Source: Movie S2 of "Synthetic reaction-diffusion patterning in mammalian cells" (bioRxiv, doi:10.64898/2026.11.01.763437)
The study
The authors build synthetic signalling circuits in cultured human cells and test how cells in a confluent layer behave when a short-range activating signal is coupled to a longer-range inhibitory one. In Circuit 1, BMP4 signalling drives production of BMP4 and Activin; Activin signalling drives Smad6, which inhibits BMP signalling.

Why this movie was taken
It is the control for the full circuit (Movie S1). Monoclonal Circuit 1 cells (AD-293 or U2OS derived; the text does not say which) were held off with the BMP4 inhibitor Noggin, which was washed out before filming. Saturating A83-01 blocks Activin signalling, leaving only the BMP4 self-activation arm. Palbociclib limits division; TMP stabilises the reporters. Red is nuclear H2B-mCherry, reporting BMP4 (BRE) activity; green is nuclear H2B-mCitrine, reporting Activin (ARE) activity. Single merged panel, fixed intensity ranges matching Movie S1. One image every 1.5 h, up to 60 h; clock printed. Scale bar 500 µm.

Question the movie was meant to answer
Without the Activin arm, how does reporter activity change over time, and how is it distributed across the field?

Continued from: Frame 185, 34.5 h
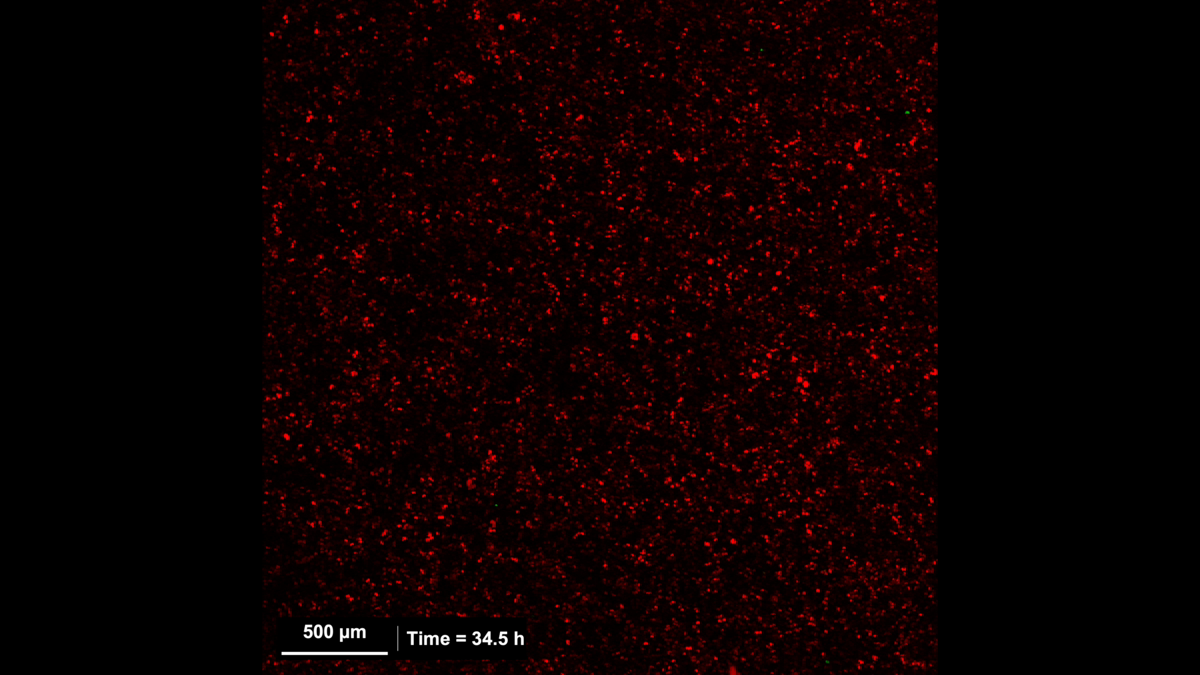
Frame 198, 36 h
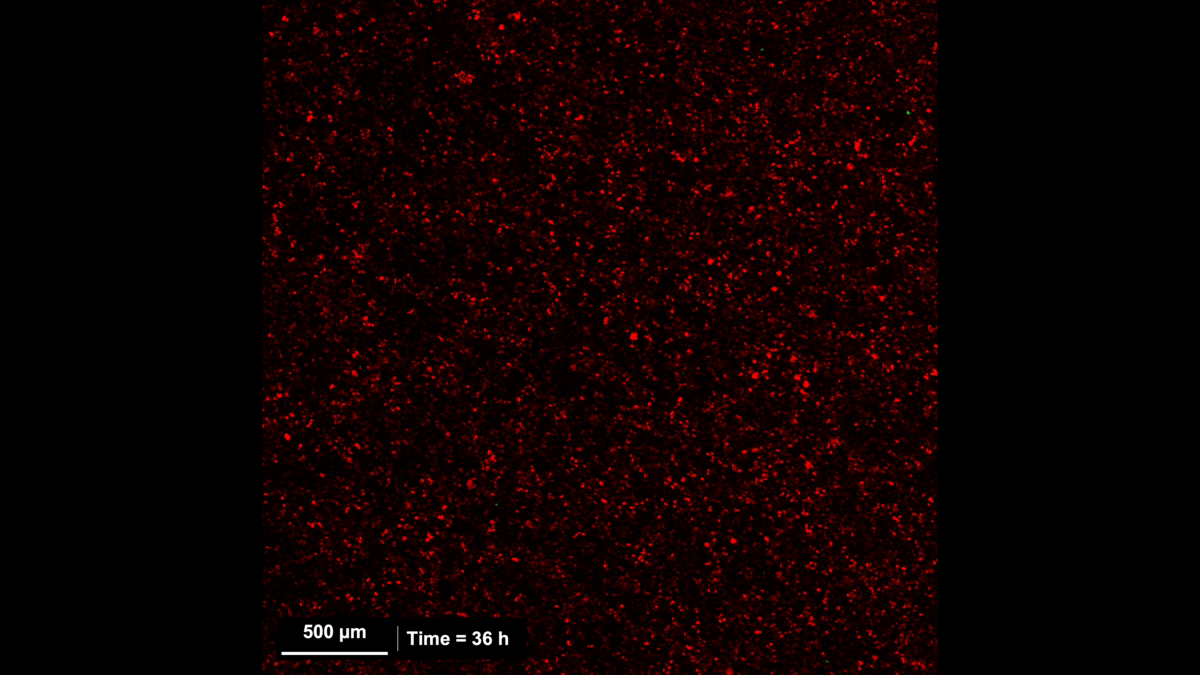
The layer continues to move toward a shared BMP-active state, with the gain again coming mostly from cells that were weak responders. In this single 1.5 h step, dim H2B-mCherry nuclei strengthen almost where they stood, and a faint background of responding cells now fills much of the space between established positives, including in the poorer half. This is too fast and widespread for division or migration under palbociclib. Late cells probably continue to convert shared BMP4 into BRE-driven reporter, with no Activin-driven Smad6 brake being induced. The step continues the rise, but cannot by itself show whether feedback is still accelerating.

The two nuclei of the strong pair sit slightly further apart but stay as bright and as large as before. No halo forms around them, so they still do not act as an organising centre. The dark gap near the middle of the layer persists but its faint margin strengthens, supporting late responders there.

H2B-mCitrine stays at the same four isolated spots, so Activin signalling still appears blocked.

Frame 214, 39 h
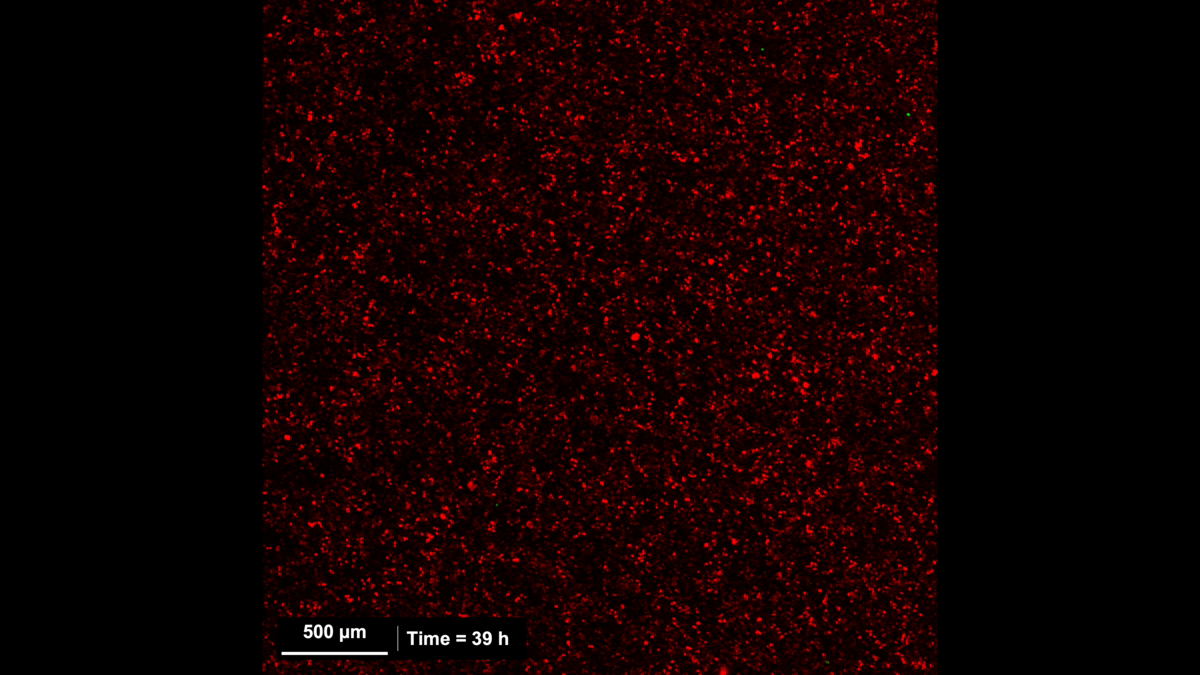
Self-activation is now recruiting most of the cells that lagged, and the layer is moving toward uniform BMP activity instead of breaking into spots. Weak H2B-mCherry nuclei strengthen almost in place through both imaging steps, and many more become visible between established positives in both halves. Rising BMP4 shared through the layer, with no Activin-driven Smad6 brake, probably drives this. The poorer half gains slightly more in proportion (33% against 28%), but the richer half still leads, and darker patches persist on the poorer side.

Nearly all strong nuclei hold steady, and some are probably at the ceiling of the fixed intensity range, which would hide further gain. A few compact bright ones leave their places, and two shift by about 50 µm while their neighbours stay put. These are probably motile or loosely attached cells rather than cells shutting off BMP signalling. None of the strong cells has gained a halo.

The four isolated H2B-mCitrine spots all persist, and two of them brighten, but no domain forms around them. Activin signalling is therefore not following the BMP rise, as expected under A83-01.

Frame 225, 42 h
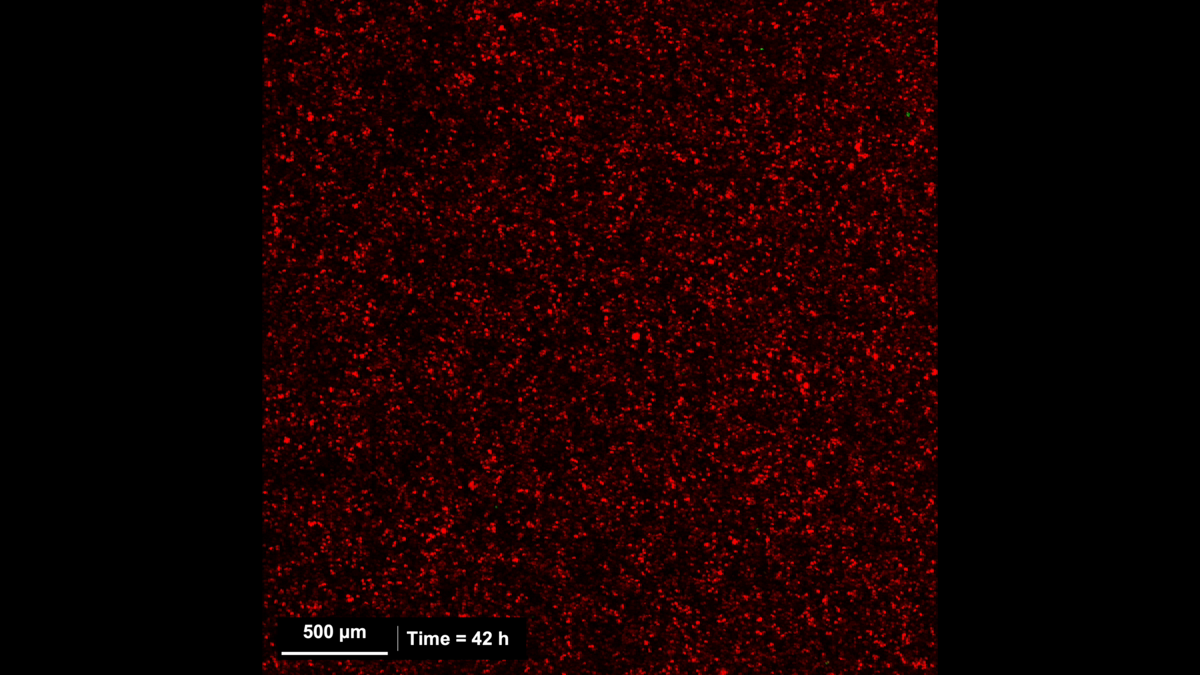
The poorer half of the layer is slowly catching up, as expected if late cells respond to BMP4 that their neighbours already share. Over these 3 h it gains about 24% in H2B-mCherry against 21% in the richer half, although the richer half still adds slightly more signal in absolute terms. In both halves weak nuclei strengthen almost in place through both imaging steps, and a faint background of responders fills much of the formerly dark space. Most of the lagging cells were therefore probably slow to engage the loop rather than unresponsive. A few dark patches remain in the poorer half, so some cells may still be absent or weakly responsive.

The gain is spread through existing gaps, with no front entering from the richer half, so locally made BMP4 probably contributes alongside any that diffuses in. Bright nuclei still stand out cell by cell, but no regular spots or cleared zones form around them, consistent with activation lacking its Activin-driven Smad6 brake.

Most of the isolated H2B-mCitrine spots weaken, while one new faint spot appears beside a BMP-active cell. They stay scattered and few, so Activin signalling still does not follow.

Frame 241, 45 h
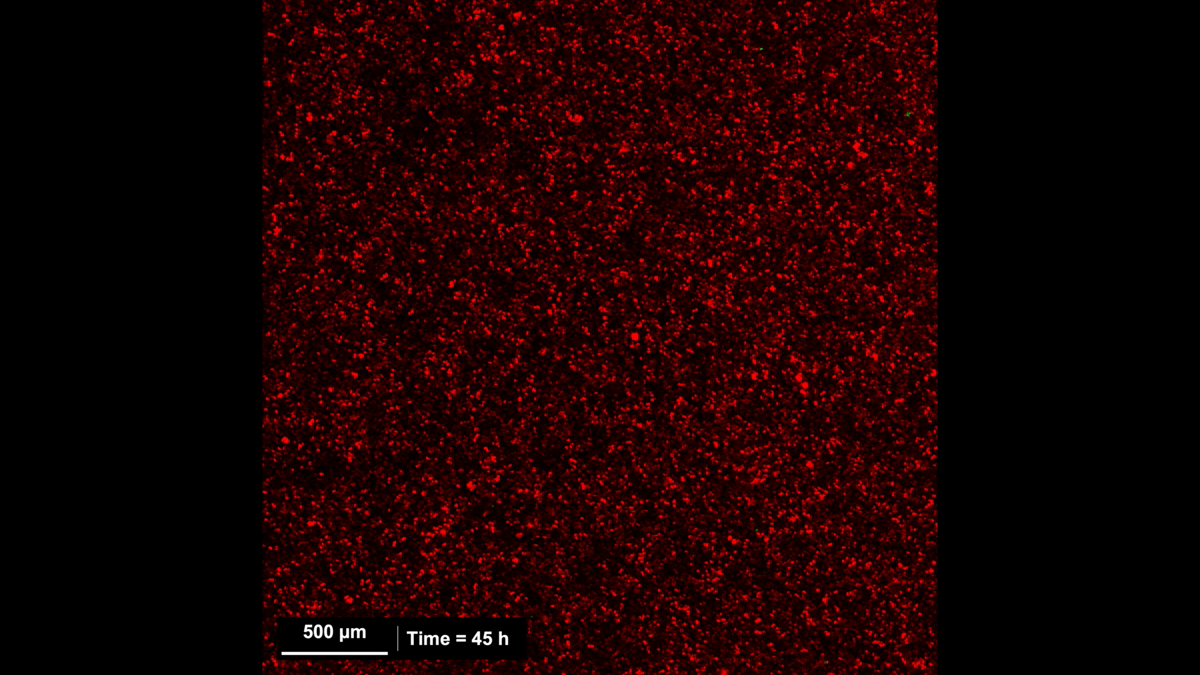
Cells throughout the layer keep raising their H2B-mCherry, but the pace has become steady: these 3 h add about as much as each 3 h since 36 h, whereas earlier steps kept growing. Rapidly growing steps are what self-activation should give early on. A steady climb is what stable reporter would give once BRE activity in most cells nears its maximum, so the loop may already be close to its ceiling while its product still accumulates. The second 1.5 h step is larger than the first, but such differences between single steps are within their scatter. Both halves gain about 16-17%, so the poorer half stays below the richer one and its darker patches persist. Part of the dim signal between sharp nuclei could be out-of-focus light.

Bright and dim nuclei still lie side by side. Immediate neighbours should sense nearly the same BMP4, so this fine-grained difference probably reflects cell-intrinsic variation in receptor level, circuit expression or reporter output. The strong pair persists without a halo, and no larger spots or cleared zones emerge, as expected without Activin-driven Smad6.

Two H2B-mCitrine spots remain clear, the one that appeared at 42 h strengthens, and two others are fading. They stay isolated, so Activin signalling still appears blocked.

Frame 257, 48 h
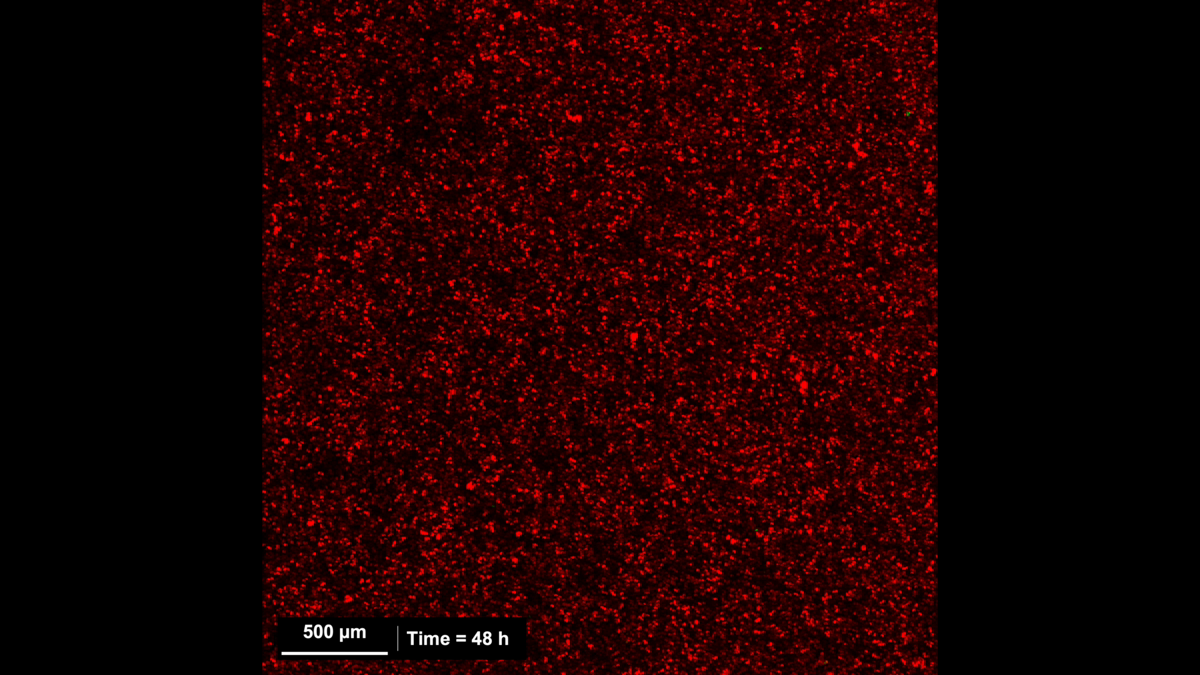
Most cells in the layer now appear to be in the BMP response, and they keep strengthening it together instead of sorting into active and silent territories. H2B-mCherry rises almost in place through both imaging steps, mainly in dim nuclei between established positives, and the dim background thickens in both halves. Shared BMP4 without an Activin-driven Smad6 brake probably sustains this. The pace stays near constant, which TMP-stabilised reporter would also show if BRE activity had already plateaued.

A broad, darker patch near one corner of the poorer half stays at roughly 60% of the layer's average while its cells also gain. That persistence suggests cells there are sparse or weakly responsive, rather than silent.

The strongest nuclei do not lead the rise. The rounded nucleus near the centre becomes elongated without losing signal, and the lower member of the strong pair grows broader as a bright neighbour abuts it. These are changes of cell shape and contact, not BMP shutdown, and neither site gains a halo.

Two clear H2B-mCitrine spots remain, and the third, which appeared at 42 h, brightens further. They are still isolated, so Activin signalling does not follow.

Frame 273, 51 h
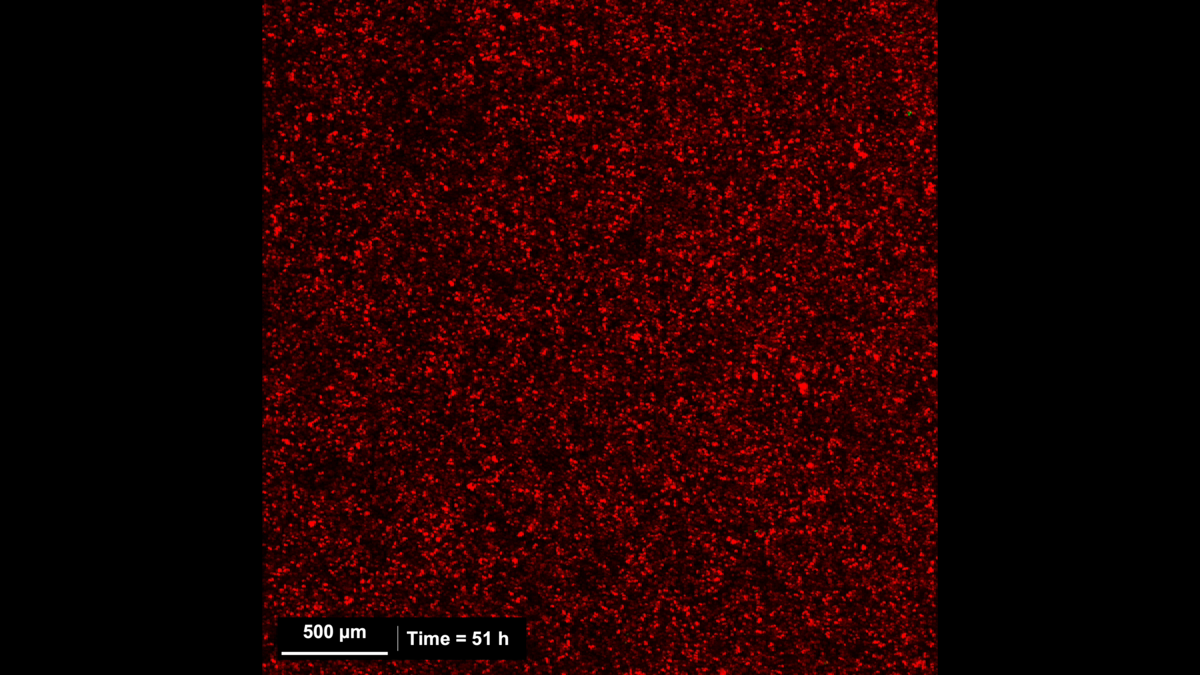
The BMP response is still rising, by about 12% over these 3 h, and the layer is evening out as its weaker cells gain. Dim H2B-mCherry nuclei strengthen almost in place through both imaging steps and fill more of the space between established positives in both halves. The strongest cells add little, so the contrast between neighbours softens. BMP4 that continues to feed its own production without an Activin-driven Smad6 brake would do this, although clipping of the very brightest nuclei also makes the layer look slightly more even than it is.

The darker patch in the poorer half and the small gap near the centre persist but gain a faint speckle, so some cells there do respond, only weakly.

The rounded nucleus near the centre first draws back to a compact shape and then becomes irregular, while its total reporter hardly changes, so it is changing shape or position rather than dying or shutting off. A bright group in the poorer half weakens while its neighbours keep brightening, perhaps through rounding, movement or cell loss.

The two clear H2B-mCitrine spots and the third, newer one remain, and one or two weaker ones are emerging. They are scattered singly, consistent with continued Activin blockade.

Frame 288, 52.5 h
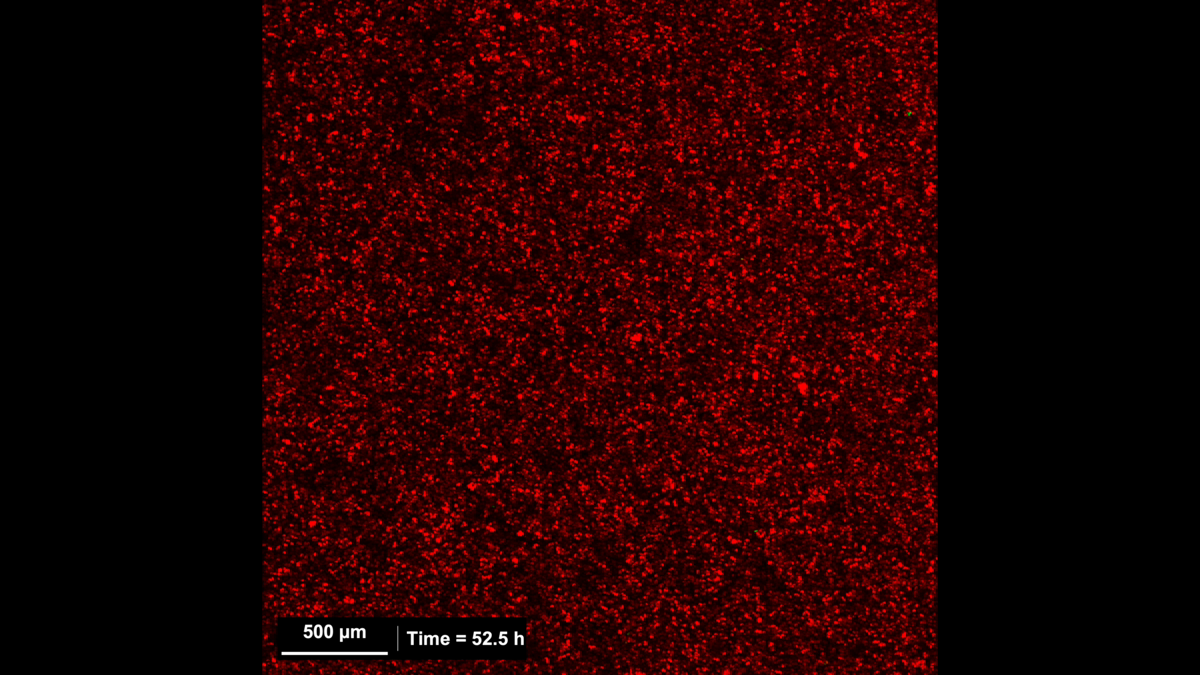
Cells across the layer raise their BMP reporter by about 6% in this single step, as fast as in most steps since 36 h, so the response has not stopped climbing. Weak H2B-mCherry nuclei gain almost in place in both halves, and faint responders thicken between established positives. The established bright nuclei mostly hold, so the layer also becomes slightly more even. The signal between nuclei rises while nuclei stay equally sharp, so a change of focus does not explain it. The loop probably still runs on shared BMP4 without Activin-driven Smad6, but a constant rate cannot tell continued feedback from stable reporter accumulating under a BRE response that has already plateaued.

Both members of the strong pair persist. The upper one changes shape slightly but stays bright, and the lower one still abuts its bright neighbour. No halo, regular spots or cleared zones form, and the darker patch in the poorer half persists.

The two clearest H2B-mCitrine spots hold or brighten, and a handful of weaker single spots now accompany them. They form no domain, so Activin signalling still appears broadly blocked.

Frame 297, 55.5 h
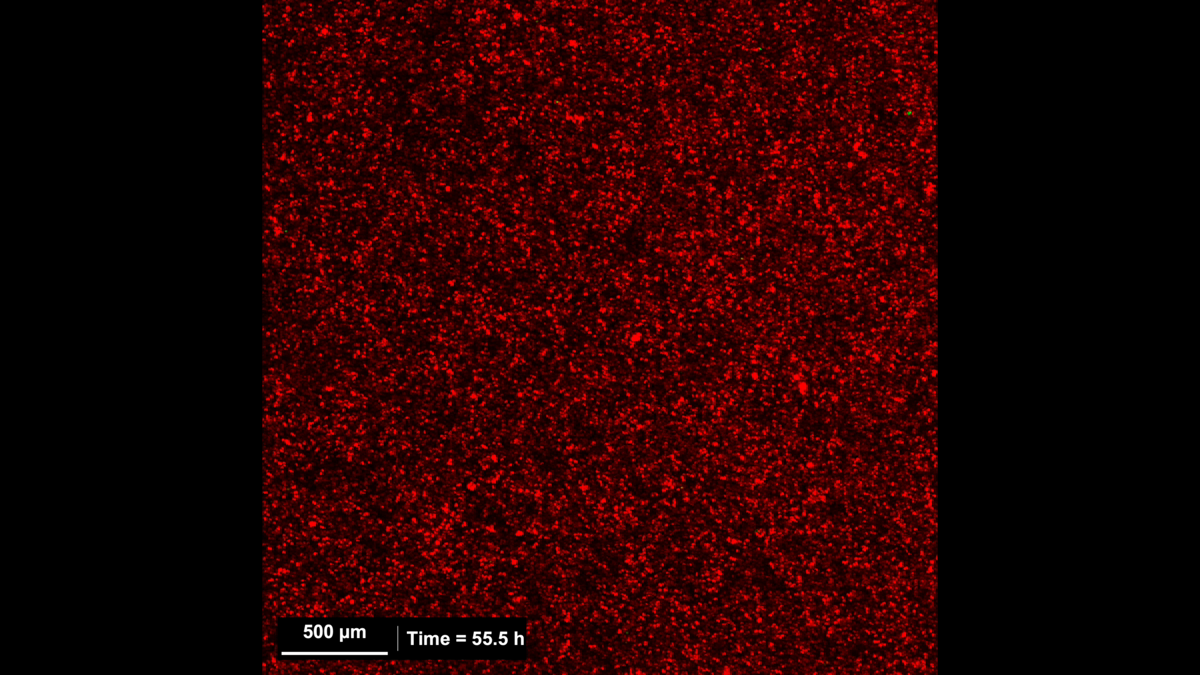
The BMP response covers the whole layer and is still strengthening, by about 8% over these 3 h, while cells become more alike. Dim H2B-mCherry nuclei and the signal between them gain through both steps and in both halves, and established nuclei keep their places. Only two or three bright nuclei in a hundred dim noticeably, and nuclei stay as sharp as before, so the evening-out comes from weaker cells gaining rather than from strong ones fading. Shared BMP4 without an Activin-driven Smad6 brake would bring weak cells closer to strong ones in this way. The rate is slightly below that of 36-51 h. Early responders now add less per step than they did, so their reporter may be nearing a balance between synthesis and loss, but the layer as a whole has not levelled off.

The darker patch and the gap near the centre persist, probably from sparse or weakly responsive cells. Both members of the strong pair remain, without a halo, and no regular spots emerge.

Isolated H2B-mCitrine spots become more numerous, from about six to eleven across the layer, although the one that appeared at 42 h is fading. None forms a domain, so Activin signalling is still broadly blocked, with perhaps a few escaping cells or some autofluorescent debris.

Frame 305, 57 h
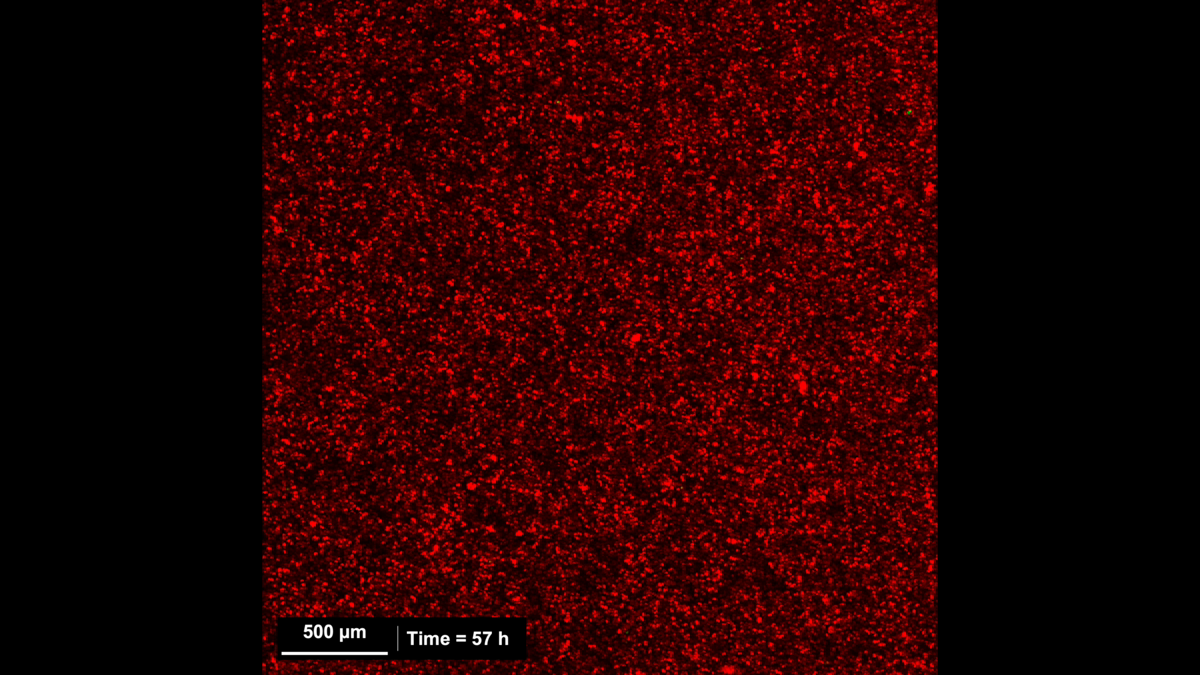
The cells hold a layer-wide BMP response that is still rising, by about 4% in this single step and at nearly the pace of the preceding ones. Established H2B-mCherry nuclei keep their places and strength, while weaker nuclei and the dim signal between them gain in both halves, so neighbours again look a little more alike. Late responders still converting shared BMP4 into reporter would do this. Stable reporter means that a steady climb need not equal rising BRE activity, and it equally gives no evidence that signalling has fallen.

Both members of the strong pair are still present and bright, close together and without a halo. The gap near the centre and other darker patches persist irregularly, without spacing that suggests inhibition around active cells.

The clearest H2B-mCitrine spot weakens slightly, and about a dozen single spots are now scattered across the layer. No domain forms, so Activin signalling still appears broadly blocked.

